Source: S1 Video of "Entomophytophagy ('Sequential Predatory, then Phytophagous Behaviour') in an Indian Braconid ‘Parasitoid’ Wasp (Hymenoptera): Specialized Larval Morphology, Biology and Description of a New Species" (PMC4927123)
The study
The authors collected leaf galls from Garuga pinnata shrubs in Kerala, south India. The galls are induced by a psyllid, Phacopteron lentiginosum, whose nymphs live inside. The authors opened galls under a stereomicroscope, recorded the psyllids and the eggs and larvae of a Bracon wasp, and described the wasp's biology and larval form.

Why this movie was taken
It is the only movie of the paper, a direct record of larval behaviour. It was recorded in the laboratory in June 2015 with a Leica S8 APO stereozoom microscope. There is no staining or fluorescent marker; colours are natural, and green is gall tissue. It is a single view. The frames appear to be filmed from a monitor: the curved coloured bands are probably screen interference, screen edges show, and the framing differs between the first and last frames. A 200 µm scale label is visible in the last frame. The larval stage, frame interval and real duration are not stated.

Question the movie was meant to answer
What does the wasp larva do inside the gall, and how do its head and body move relative to its surroundings?

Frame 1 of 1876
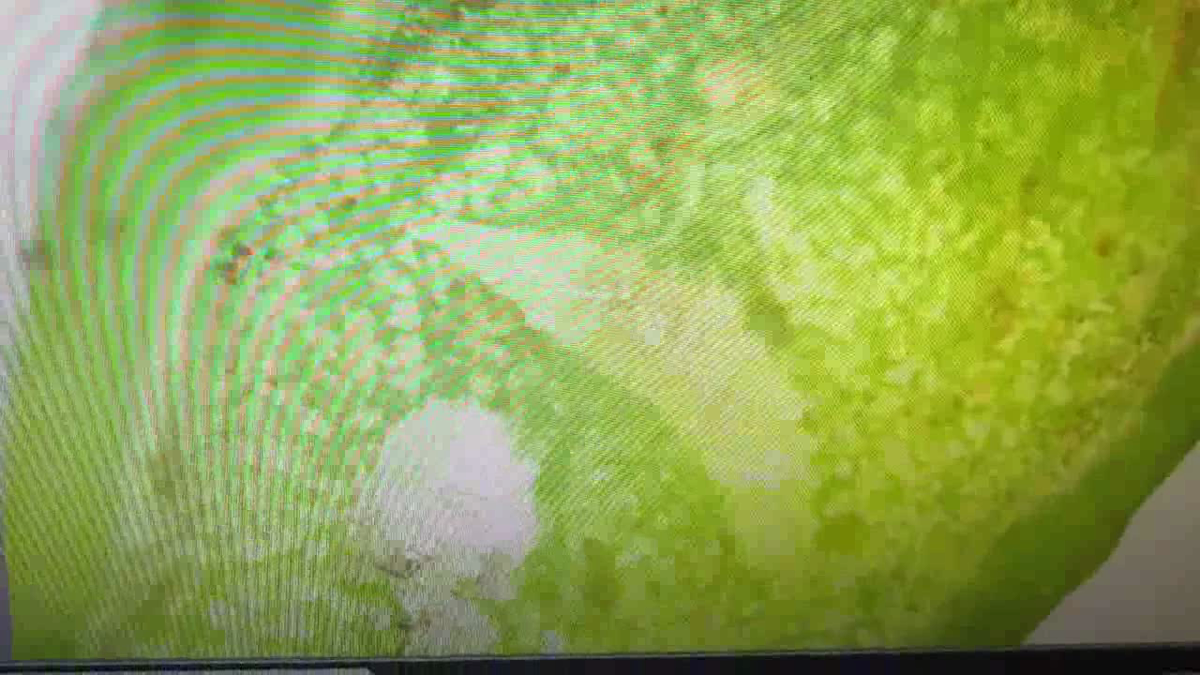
This is an opened *Garuga pinnata* leaf gall, a plant organ built under an insect's control. Psyllid nymphs, feeding through piercing mouthparts, induce the leaf to proliferate into a thick, fleshy wall around the chamber they live in. In other galls, the tissue lining such chambers is often soft and nutrient-rich, so the gall is both shelter and food. The cut wall here is a mass of plump, granular, still-green parenchyma bounded by a denser, darker outer rind, so the tissue looks fresh.

The second player is a *Bracon* larva. Braconid larvae are legless and move by squeezing body fluid along with segmental muscles, while a small head works a pair of mandibles. Most braconids are parasitoids of other insects, but the genus also includes a species that hunts mites inside leaf galls and one that eats seeds (PMC8810843), so psyllids and the living wall are both possible food. Where the head goes, and whether it works against prey or parenchyma, is what the movie can test.

The pale body lying against the wall is probably the larva. It has one narrow, translucent end and one broader end, and a single frame cannot say which is the head; segments and mandibles are not resolved. The rounded white mass beside it is granular, with flakes at its edge, and could be waxy insect material. No psyllid is identifiable, and one frame cannot show movement or feeding.

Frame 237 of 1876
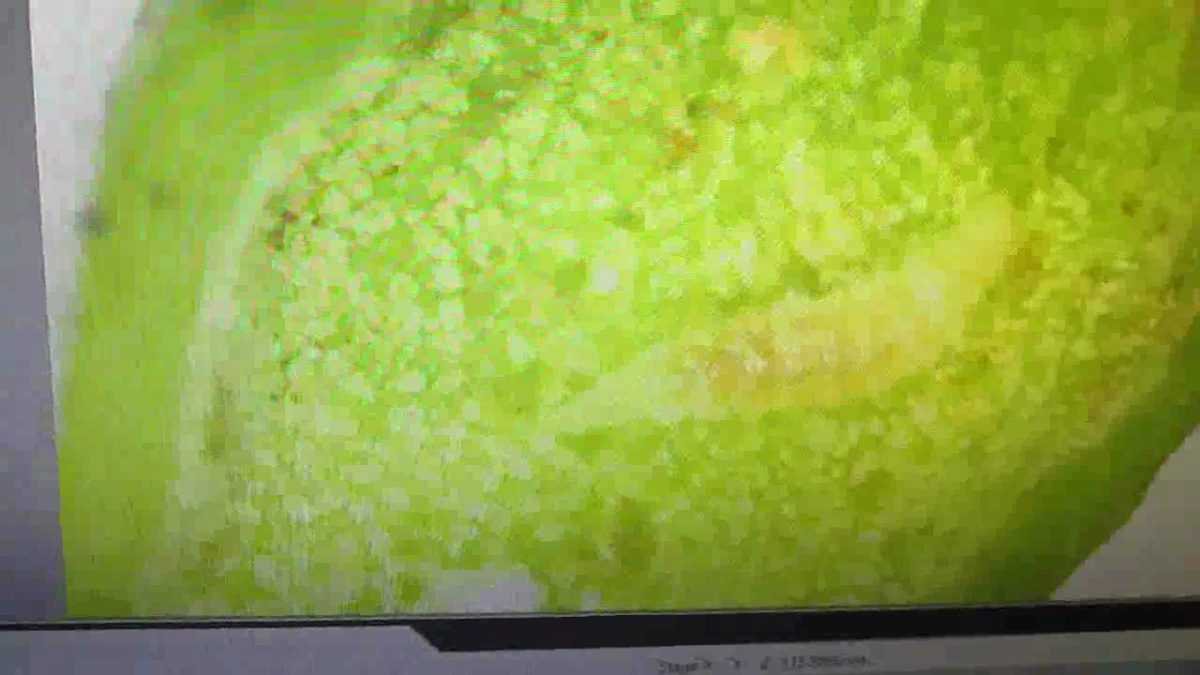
The larva is alive and turning on the gall tissue, and its broader end does most of the exploring. The narrow end first swings toward the white mass. It then stays in roughly the same area, shortening to a blunt tip and drawing out again. Meanwhile the broader end lifts, hooks sharply the other way and sweeps up again, roughly 0.4 mm each way, and the mid-body shifts about 150 µm toward that end. Segmental muscles squeezing body fluid could lengthen and blunt the ends in a legless larva, while one-sided contraction bends the trunk. The broad, wide-ranging end is therefore the likelier head, perhaps probing, and the narrow end a tail that holds the lining.

Mottled material travels with the mid-body and is probably gut contents or fat body seen through thin cuticle.

The white mass is a loose object: just after the narrow tip touches it, it slides about 200 µm over the tissue in some 30 frames. The tip does not follow, so the larva may have freed it but cannot have pushed it all that way. It could be a wax-covered psyllid or its waste, since nymphs of another psyllid coat their honeydew in whitish wax (PMC3677883). The wall cells show no clear loss, and no feeding is visible.

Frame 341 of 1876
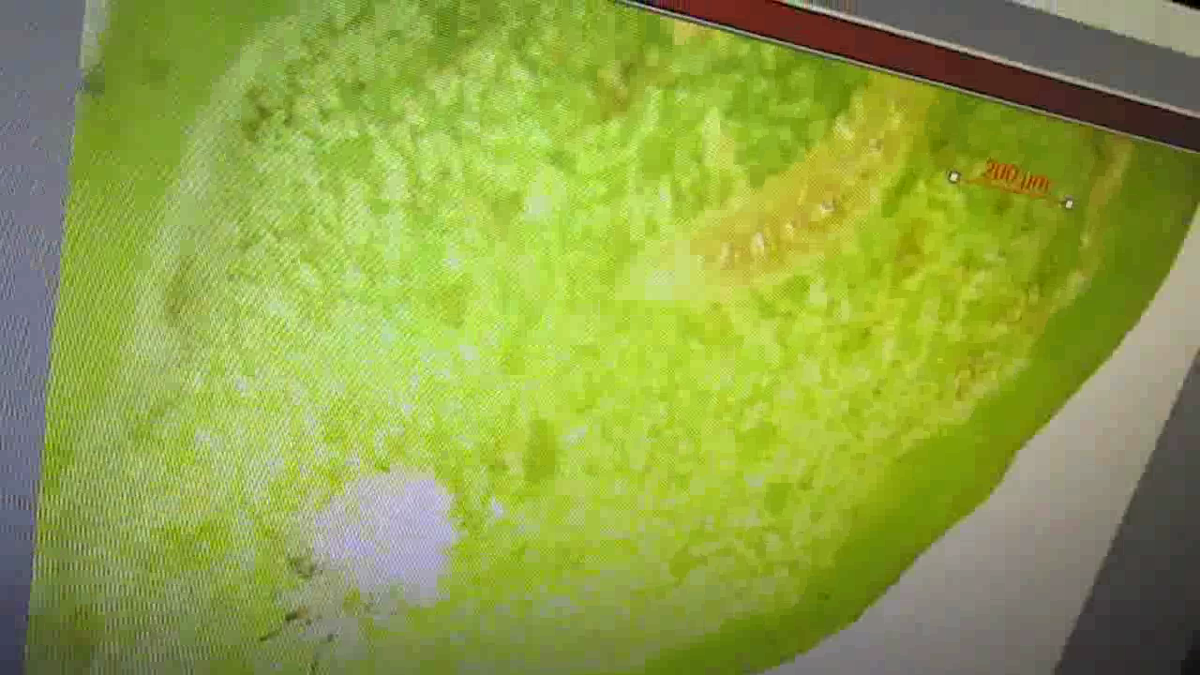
The larva now shifts its whole body: its broader end swings and stretches ahead, and the narrow end is then drawn up behind it. Early in the interval the broader end swings clear of a brown mark in the wall that it had been lying against. The narrow end stays outstretched at first, then turns blunt, stretches again and finishes roughly a quarter of a millimetre nearer the rest of the body, leaving the trunk shorter and gently curved. Lengthwise muscles probably shorten the rear segments after the front has extended, while unequal contraction on the two sides bends the body. A reach followed by a pull-up from behind is what a legless larva moving head-first would do, so this fits the broader end being the head.

By the on-screen scale the larva is about 0.6–0.8 mm long. The last larval stage of another gall-dwelling *Bracon* is 1.8–2.1 mm (PMC8810843), so this one is probably young. A row of pale flecks now shows along the brownish mid-body; sharper focus helps reveal them, and they may be fat-body lobes or segmental folds.

The white mass keeps its place relative to the wall, with thin dark fragments at its edge. No bite mark, tissue loss or prey contact is visible.

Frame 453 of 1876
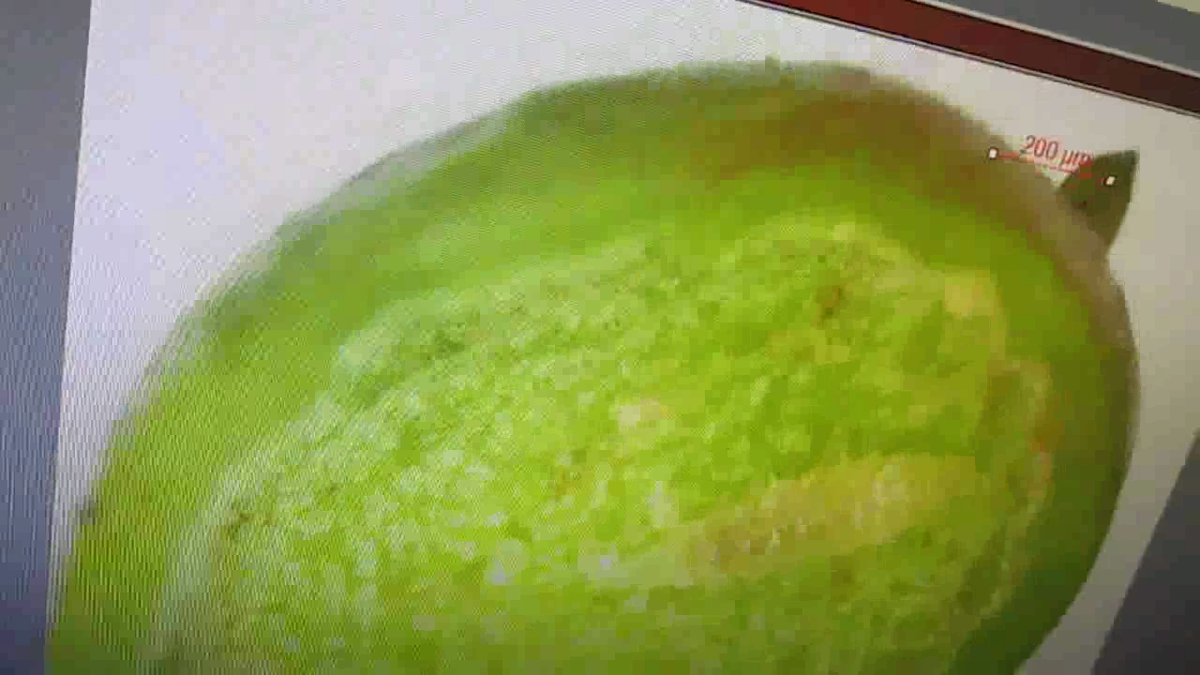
The larva keeps working its trunk inside what now looks like the closed end of the gall's chamber. The gall is shifted under the microscope, bringing in a thick wall, a browned shoulder and a pointed outer tip. Measured against brown and pale marks in the lining, the larva swings round, and by the end its mid-body has moved up to about 150 µm, partly toward that tip, though parallax could inflate the figure.

Its pale narrow end is drawn in early, then extends again, while the opposite end changes from blunt to pointed and back to rounded. Segmental muscles probably push body fluid alternately toward each end. Both ends can taper, so outline alone does not identify the head, but the shift is again led by the broader end, as expected if that end is the head.

Midway, one flank stands out as evenly spaced bumps, favouring segmental folds or lobes over fat body alone. Another gall-dwelling *Bracon* larva has rows of protuberances on its back (PMC8810843); here such bumps might help a legless larva grip the wall. No bite or tissue loss is visible.

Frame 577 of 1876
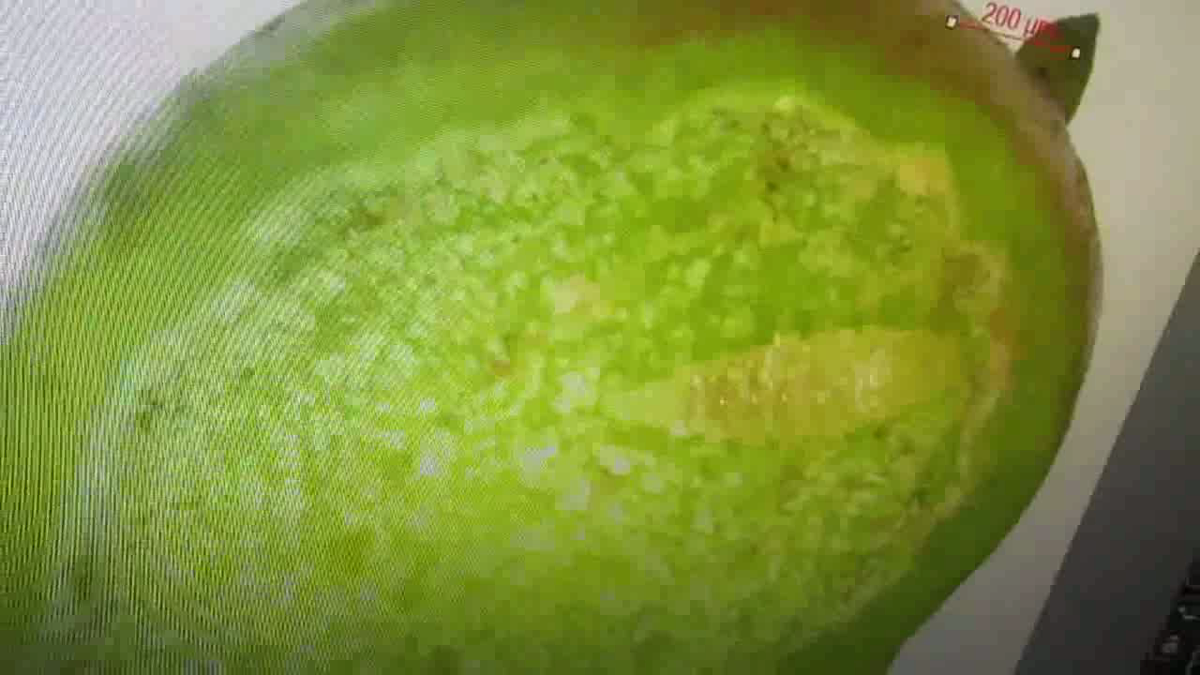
The larva is using the end nearer the gall's tip as its exploring end, while its opposite, narrow end stays roughly in place on the lining. The trunk curves as the tip-facing end stretches into a brownish recess in the chamber margin, a swing of roughly 150 µm. That end stays at or near the recess through most of the interval, then swings back, leaving the body straight and the end broad.

Unequal contraction of muscles on the two sides probably bends the trunk, while body fluid lengthens the reaching segments. The anchored end also draws in by about 100 µm, goes blunt and then points out again, consistent with fluid shifting along the body. Evenly spaced flank bumps persist through these changes and might brace the larva.

This division of labour, one end reaching and the other holding, strengthens the case that the tip-facing end is the head. The reach may be searching or tasting tissue; mandibles are unresolved, no prey is identifiable, and the recess shows no clear loss.

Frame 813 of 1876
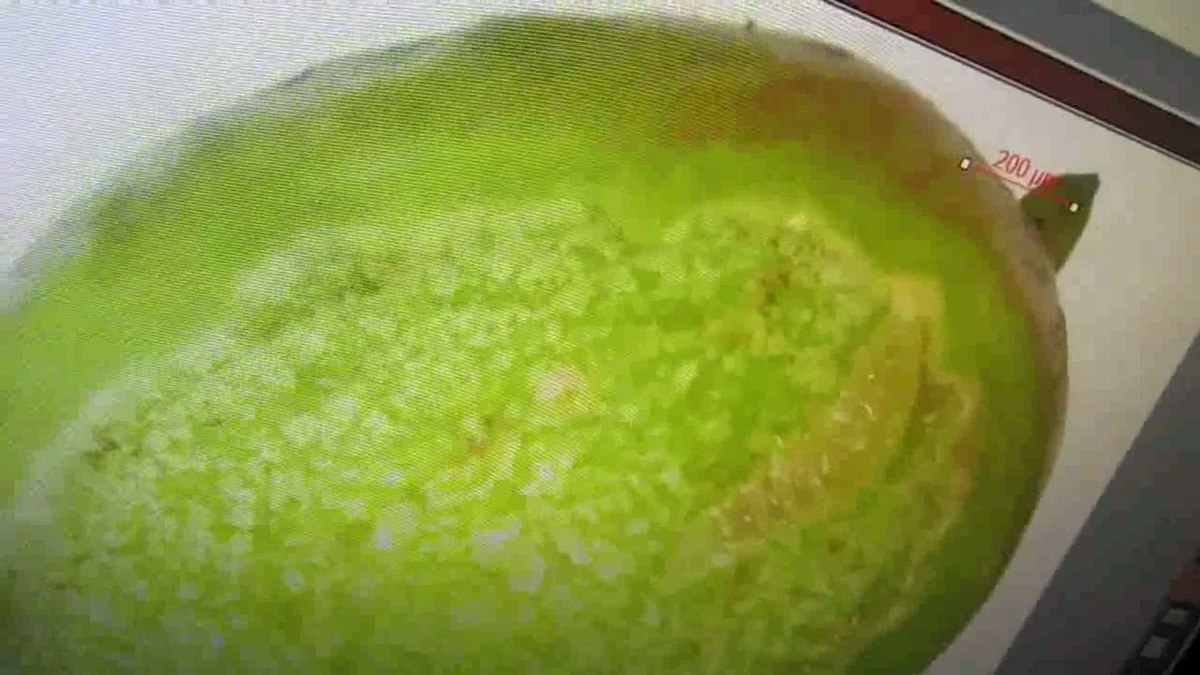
The larva now makes real headway: its presumed head leads along the chamber margin toward the gall's tip, and the rear follows. Measured against fixed marks in the lining, the leading end first reaches the margin below the brownish recess, then bends sharply up beside the recess. The rear draws in behind it, the front shortens for a moment, and a second stretch carries the head to the pale yellowish lump. The head finishes about 280 µm from where it began and the rear about 180 µm.

The rear probably anchors while one-sided muscle contraction steers the front and body fluid extends it; lengthwise muscles then pull the rear up. This repeated order strengthens the head assignment and goes beyond pivoting in place.

After reaching the lump, the tip draws back slightly and stretches out to it again. Repeated contact with one spot could be tasting, probing or the start of feeding. The lump stays fixed to the wall, suggesting plant tissue rather than a psyllid, but it shows no clear loss and mandibles remain unresolved.

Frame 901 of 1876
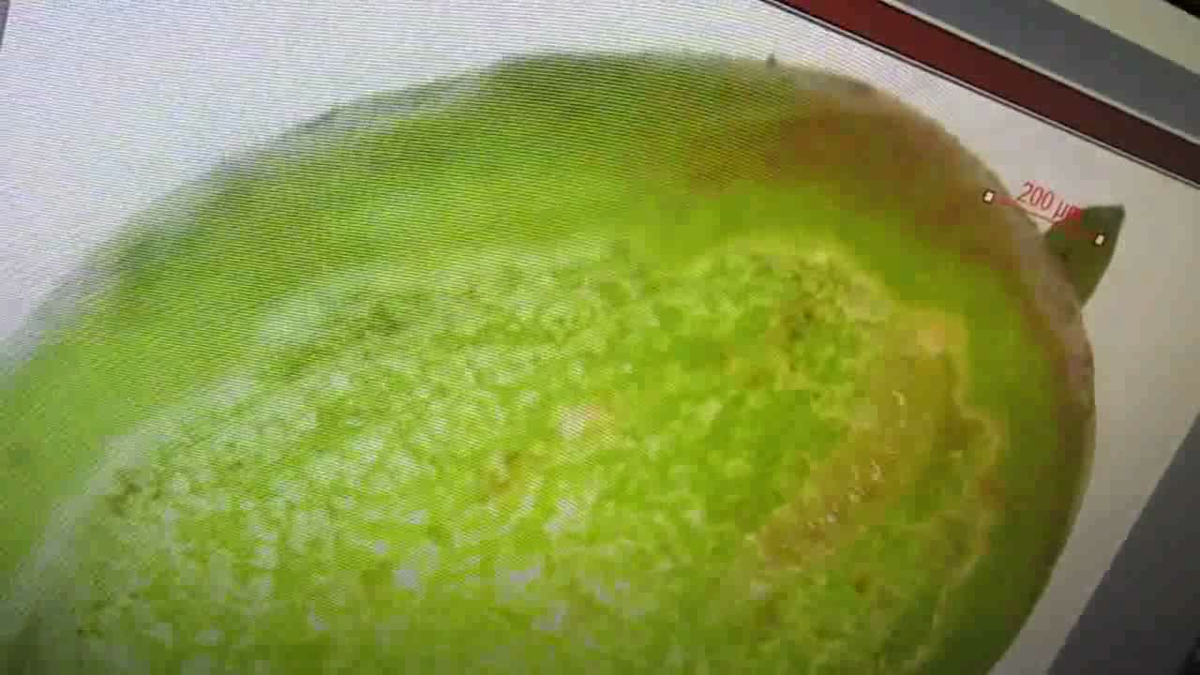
The larva stays at the chamber margin, trading travel for repeated stretching and drawing-in against its far wall. Its presumed head, narrow and touching the pale lump at first, pulls back enough to open a green gap, then returns as a broader front that remains beside the lump. The rear stays near its old place on the lining, tapers out briefly, and ends perhaps 40 µm farther forward, leaving the body shorter and thicker. Lengthwise muscles probably shorten the trunk, and the displaced body fluid swells the front segments.

The pale flecks line up along much of the body, appear nearer one flank at the front, then become patchy. The larva may be rocking or rippling its segments, although some flecks could be glints off wet cuticle, weakening my fat-body reading.

Staying at one spot fits sustained probing or feeding, but also a blocked advance. The lump shows no clear loss, and no mandible stroke or prey is visible.

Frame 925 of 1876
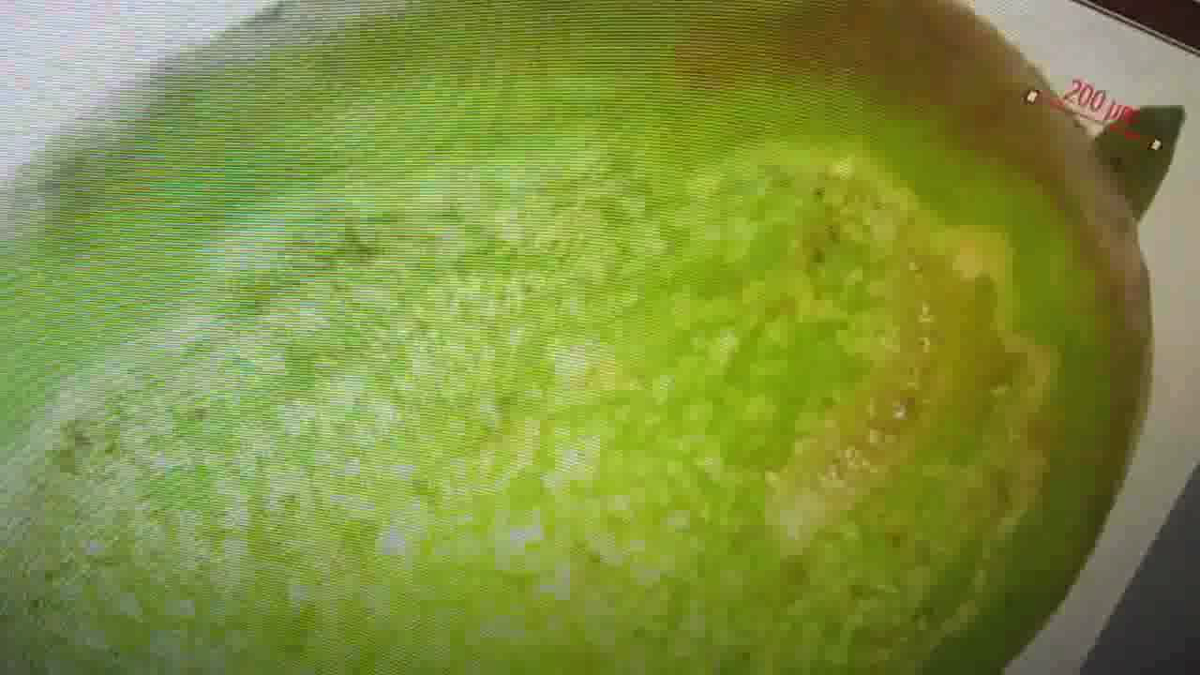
The larva stays anchored and works its front segments beside the same spot, making no new headway. Its rear keeps its place on the lining while the trunk settles into a gentle arc, and the presumed head end seems to extend a little along the inner side of the pale lump. Muscles shortening more on the inner flank, with body fluid pushed forward, could produce this. The extreme rear also becomes paler, perhaps because its mottled contents have moved forward.

The patchy flecks become a nearly continuous row following the curve, roughly 40–50 µm apart. Such regular spacing suggests one fleck per segment, probably light glinting from wet segmental bulges, although repeated fat-body lobes remain possible. Sharper focus may reveal some of them.

Bending while the rear holds fits continued probing or bracing against the lump better than crawling. The lump keeps its shape, and no mandible stroke, prey or tissue loss is visible, so feeding remains unproven.

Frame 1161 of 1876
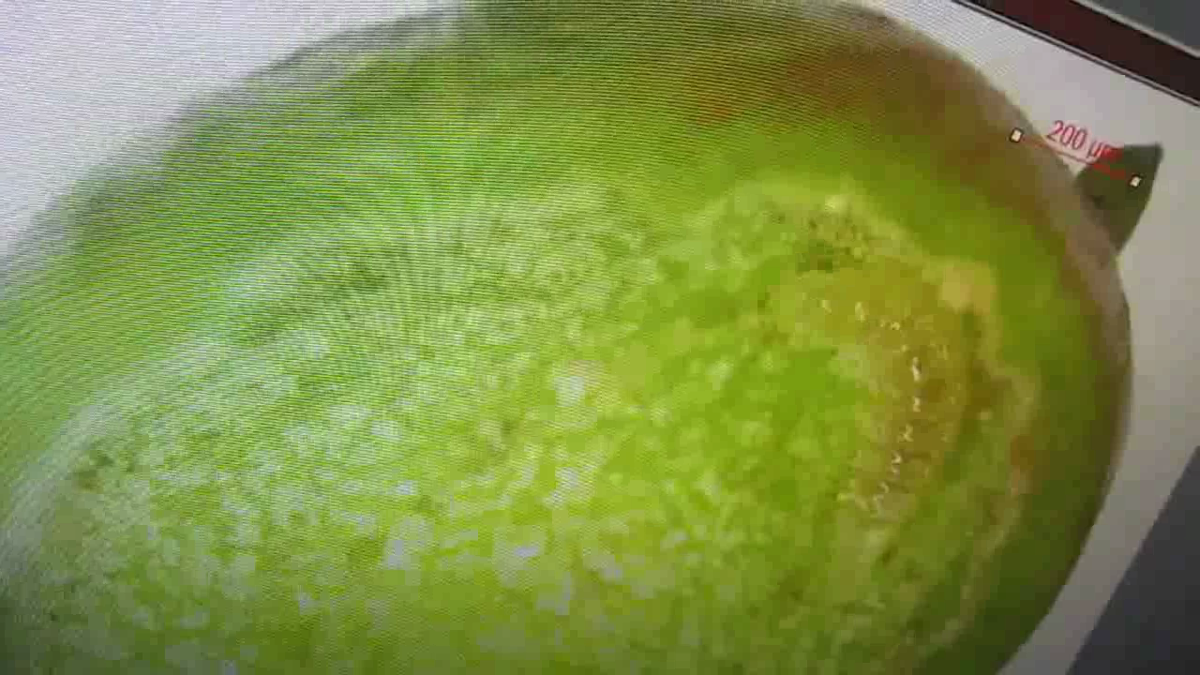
The larva leaves the pale lump and turns along the chamber lining, probing as it goes. While its front is still beside the lump, its rear first draws up about 60 µm. Its presumed head then bends away to the dark-speckled patch of lining and reaches out and withdraws over it: three reaches of roughly 40–90 µm, the second swinging to the chamber margin and the third hooking inward. During the second reach the pale tail lifts and swings in, and the flecks then shift in turn from rear to head, as a wave of segmental contraction would move them. In all, the rear ends about 120 µm from its starting place, leaving the body hooked around the chamber's end. One-sided contraction probably steers the front while the wave brings up the trunk, which further supports my head assignment.

The fleck row bends with the trunk and now shows short, regularly repeated marks, sometimes angled, strengthening the link with segmental folds or lobes.

The lump looks intact after the larva moves off, so sustained feeding there becomes less likely; brief tasting or an obstacle fits better. A dark spot shows at the head's edge during the first two reaches and is lost when it withdraws. This could be a speck nudged along, a shadow or the mouthparts. Repeated reaching fits searching or tasting, but no mandible stroke, prey or tissue loss is visible.

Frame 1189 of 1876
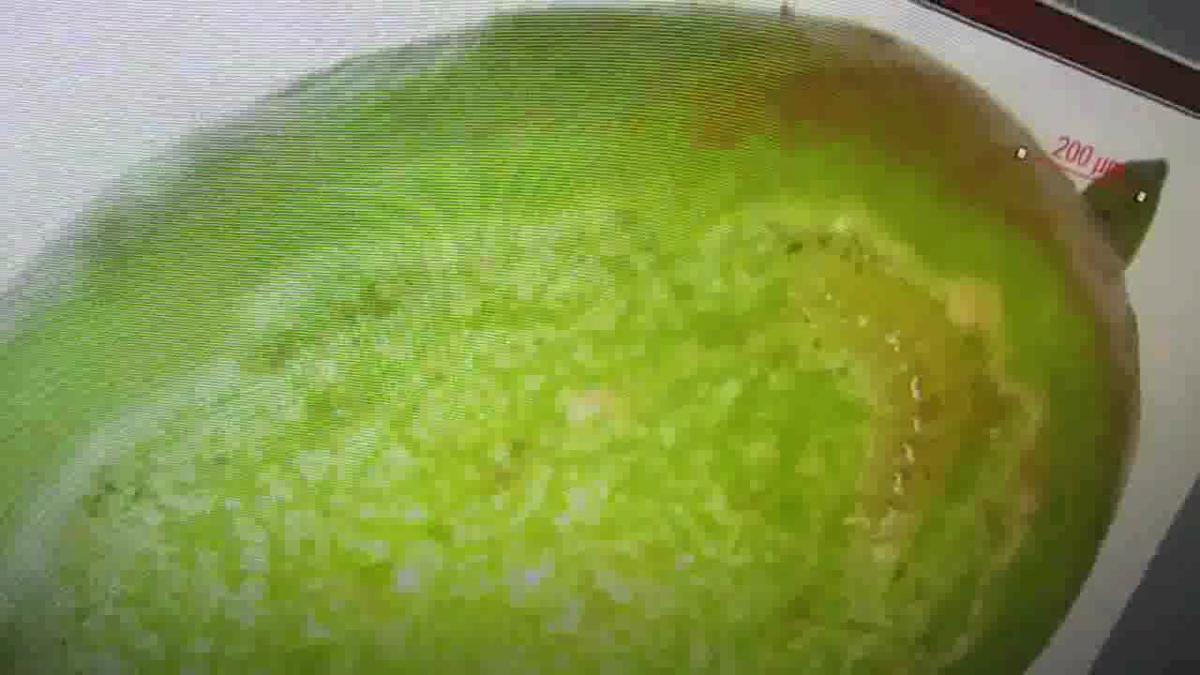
The larva pivots its front over the dark-speckled lining while its rear holds the wall, so this is the steering half of its gait without the pull-up that would make it a step. Early in the interval the presumed head, which had hooked inward away from the chamber margin, swings roughly 50–70 µm toward that margin and then stays there, leaving the front of the trunk less sharply bent. Muscles on the inner flank probably relax as those on the margin side shorten, with body fluid keeping the segments firm.

The head end now overlies part of the speckled patch, and specks show beside its inner flank where it had lain. Much of the patch's changed outline is therefore covering and uncovering, not tissue removed. One dark spot, however, turns up at the head's tip as it arrives; it could be a nudged speck, a shadow or the mouthparts. The specks could be frass, psyllid debris or browned cells, any of which might hold a searching larva's attention. The pale lump remains intact, and no mandible stroke or prey is visible.

